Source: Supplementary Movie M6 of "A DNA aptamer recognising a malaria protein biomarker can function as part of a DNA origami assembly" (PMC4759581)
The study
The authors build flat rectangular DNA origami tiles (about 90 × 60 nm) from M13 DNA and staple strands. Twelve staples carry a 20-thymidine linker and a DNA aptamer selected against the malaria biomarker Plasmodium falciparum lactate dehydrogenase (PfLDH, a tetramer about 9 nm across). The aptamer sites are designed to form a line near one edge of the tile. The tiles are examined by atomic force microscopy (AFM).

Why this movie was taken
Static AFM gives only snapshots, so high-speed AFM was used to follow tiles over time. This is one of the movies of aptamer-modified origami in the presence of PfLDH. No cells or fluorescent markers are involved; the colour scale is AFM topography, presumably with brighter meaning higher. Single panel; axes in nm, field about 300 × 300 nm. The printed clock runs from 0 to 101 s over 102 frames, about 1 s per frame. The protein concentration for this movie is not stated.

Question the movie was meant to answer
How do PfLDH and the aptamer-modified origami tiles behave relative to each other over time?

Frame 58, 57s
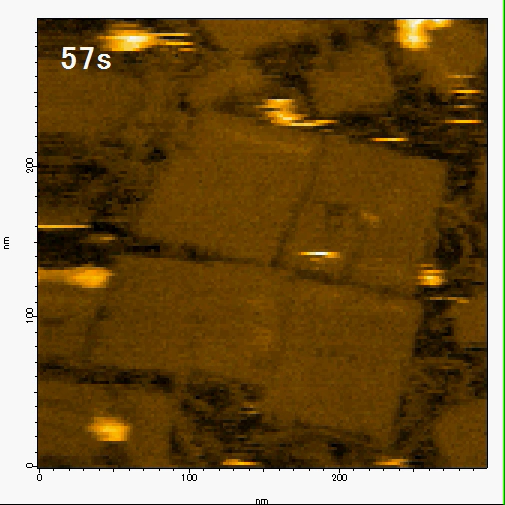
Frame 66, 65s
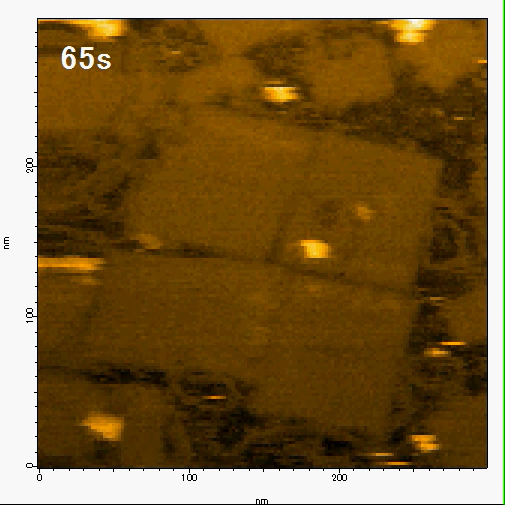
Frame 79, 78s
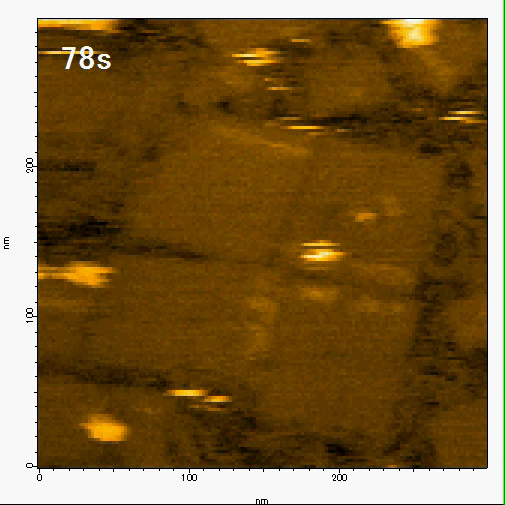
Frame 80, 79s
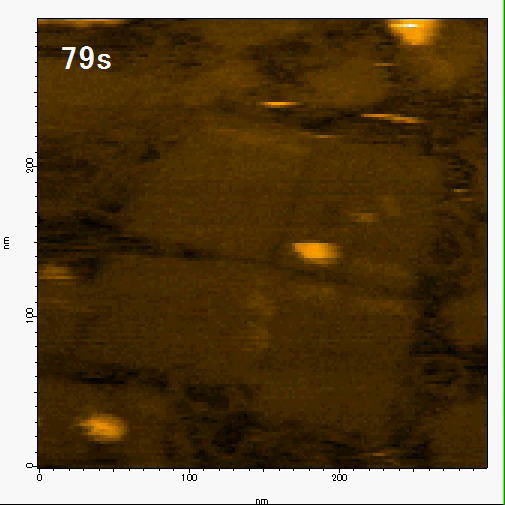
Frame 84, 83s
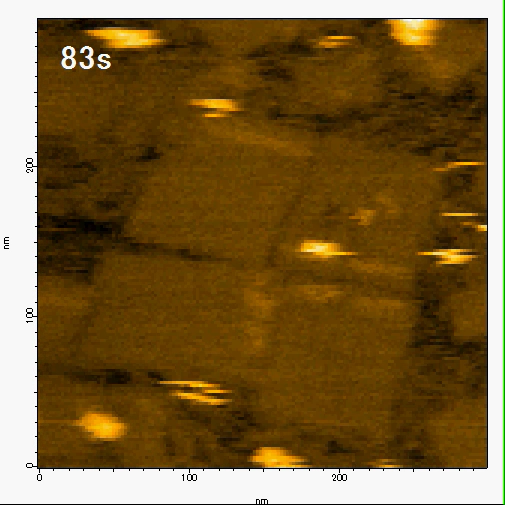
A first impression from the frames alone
Protein-sized particles repeatedly stop at the opposite end of the strip pair that holds the central particle. Frames: particles or fragments occur at or near the right-hand seam mouth at 57 s, stay there at 66-70 s, and are present again at 80, 86 and 101 s. In the late frames, the upper tile's strip follows its lower edge and the lower tile's strip follows its upper edge, so the two run side by side along this seam. The long-held particle sits at the inner end of the upper strip and the visitors stop near its outer end, while the middle carries no tall particle in the frames shown. Inference: terminal aptamers may be more accessible than those in the crowded middle, giving strong and weak capture at the two ends. Alternative: the seam mouth is a sticky or geometric trap that happens to coincide with the strip end.

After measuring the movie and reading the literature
Protein pauses beside tiles, not on strip end
Protein-sized blobs do pause at the gap where two DNA tiles meet, but only one of five visits lasted more than a frame and it was centred just off the tile, so this single movie does not show capture by the end of the aptamer strip.

First, what could not be tested: there is no aptamer-free tile movie and no terminal-only or middle-only aptamer tile, so the cause of the pauses is open.

The movie shows aptamer-bearing DNA tiles packed on mica, one particle held on a tile, and mobile particles around them. The first reader proposed that visitors repeatedly stop at the far end of the held particle's aptamer strip because end aptamers are more accessible.

After registering frames to the tiles, tall objects are indeed seen at the right seam mouth: compact blobs in 9 of 99 frames, five episodes. Only one of the five, frames 67-71, lasted more than one frame. That blob was centred about 3 nm outside the tile edge and 10 nm past the strip end, although its broadened outline overlaps the edge. On the tile, the strip's outer ends show signal in 1 and 2 of 99 frames and its middle in 1, with no compact blob at either. So no end-versus-middle difference is seen.

The reader's own test was a perimeter comparison. It came out mixed. The right mouth exceeds strip-free corners (0 compact frames) and bare mica (0-2), so it is a real local site. But the left seam mouth is busier (40 compact frames), and the upper edge beside another strip ties with it (9); in the late window the right mouth ranks second (9 against 14 and 7). Two other exposed strip ends had no compact blob, though traffic there is low.

Some measurements favour the rival of tethered capture: all three hotspots lie within about 20 nm of a strip, and in M5 two proteins sit about 41 nm apart near opposite strip ends. M5 is one tile and one event, and M4 has a protein between two others. Fig. 4c,e shows strips filling with up to four proteins.

The supplement states that KCl was added during M6, releasing protein from tiles, and that it weakens mica contact too. Mobile particles pausing along tile boundaries is therefore the simplest account (inference, about 65%). Capture by a tethered terminal aptamer stays possible (about 20%); loose DNA (10%) and artefact (5%) make up the rest.

The paper neither reports nor plots this. The nearest opened work, on position-dependent staple incorporation and on crowding of proteins on origami, does not describe it. What is left is one unexplained pause site in one movie: observation partly right, interpretation unsupported, interest low.

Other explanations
1. Weak capture by a terminal aptamer on its flexible tether (about 20%). For: a 20-T linker plus aptamer could span about 10 nm (inference); all three hotspots are within about 20 nm of a strip; M5 has proteins near opposite strip ends. Against: blob centred off the tile, 1 sustained stay, strip ends on the tile have 0 compact frames, two other exposed strip ends have 0 compact frames (in low-traffic places).
2. Loose scaffold loop or DNA debris at the mouth holds particles (about 10%). For: ring-like DNA lies on the mica nearby. Against: the ring itself collects few particles; perimeter points beside it 2-4 any-frames.
3. Scan or registration artefact (about 5% for frames 67-71, which span 16-24 px in height at 1-2 px position sd; likely for many 3-4-line streaks elsewhere).
4. End-versus-middle accessibility of the strip: not shown; 1-2/99 at ends against 1/99 in the middle, compact 0 at both.

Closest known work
Nearest: PMC4759581 (source, opened): same system, bound protein and KCl dissociation; no site comparison.
PMC5913233 (opened, passages): staple incorporation is lower at edges than in the centre of DNA origami; same question of position, but DNA-PAINT and no protein; would disfavour terminal sites.
PMC12257290 (opened, passages): crowding and steric hindrance limit streptavidin in dense biotin arrays; same crowding idea, different ligand, no strip-end effect seen in the passages read.
PMC7496922 (opened, passages): HS-AFM scanning can itself disrupt protein binding on origami; bears on short stays, not on this site.
PMC11475364 (search abstract only): sub-100 ms streptavidin dwells on origami.
Left as new: only an unexplained local pause site with one sustained stay.

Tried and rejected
Library phase correlation failed and was replaced by windowed FFT cross-correlation. Using colour to decide whether visitors stand on mica or tile was rejected: the colour scale is non-linear and visitor apices overlap those of other particles. No significance test was made: 5 compact episodes, 1 sustained, at a site chosen after seeing the data. M5 rejected as a replicate (1 tile, 1 event); in addition its first protein's peak fell from about 490 to 229 units, the level of the neighbouring bumps, by sampled frame 60 while the second stayed near 480. Other exposed strip ends are weak controls because traffic there is low.

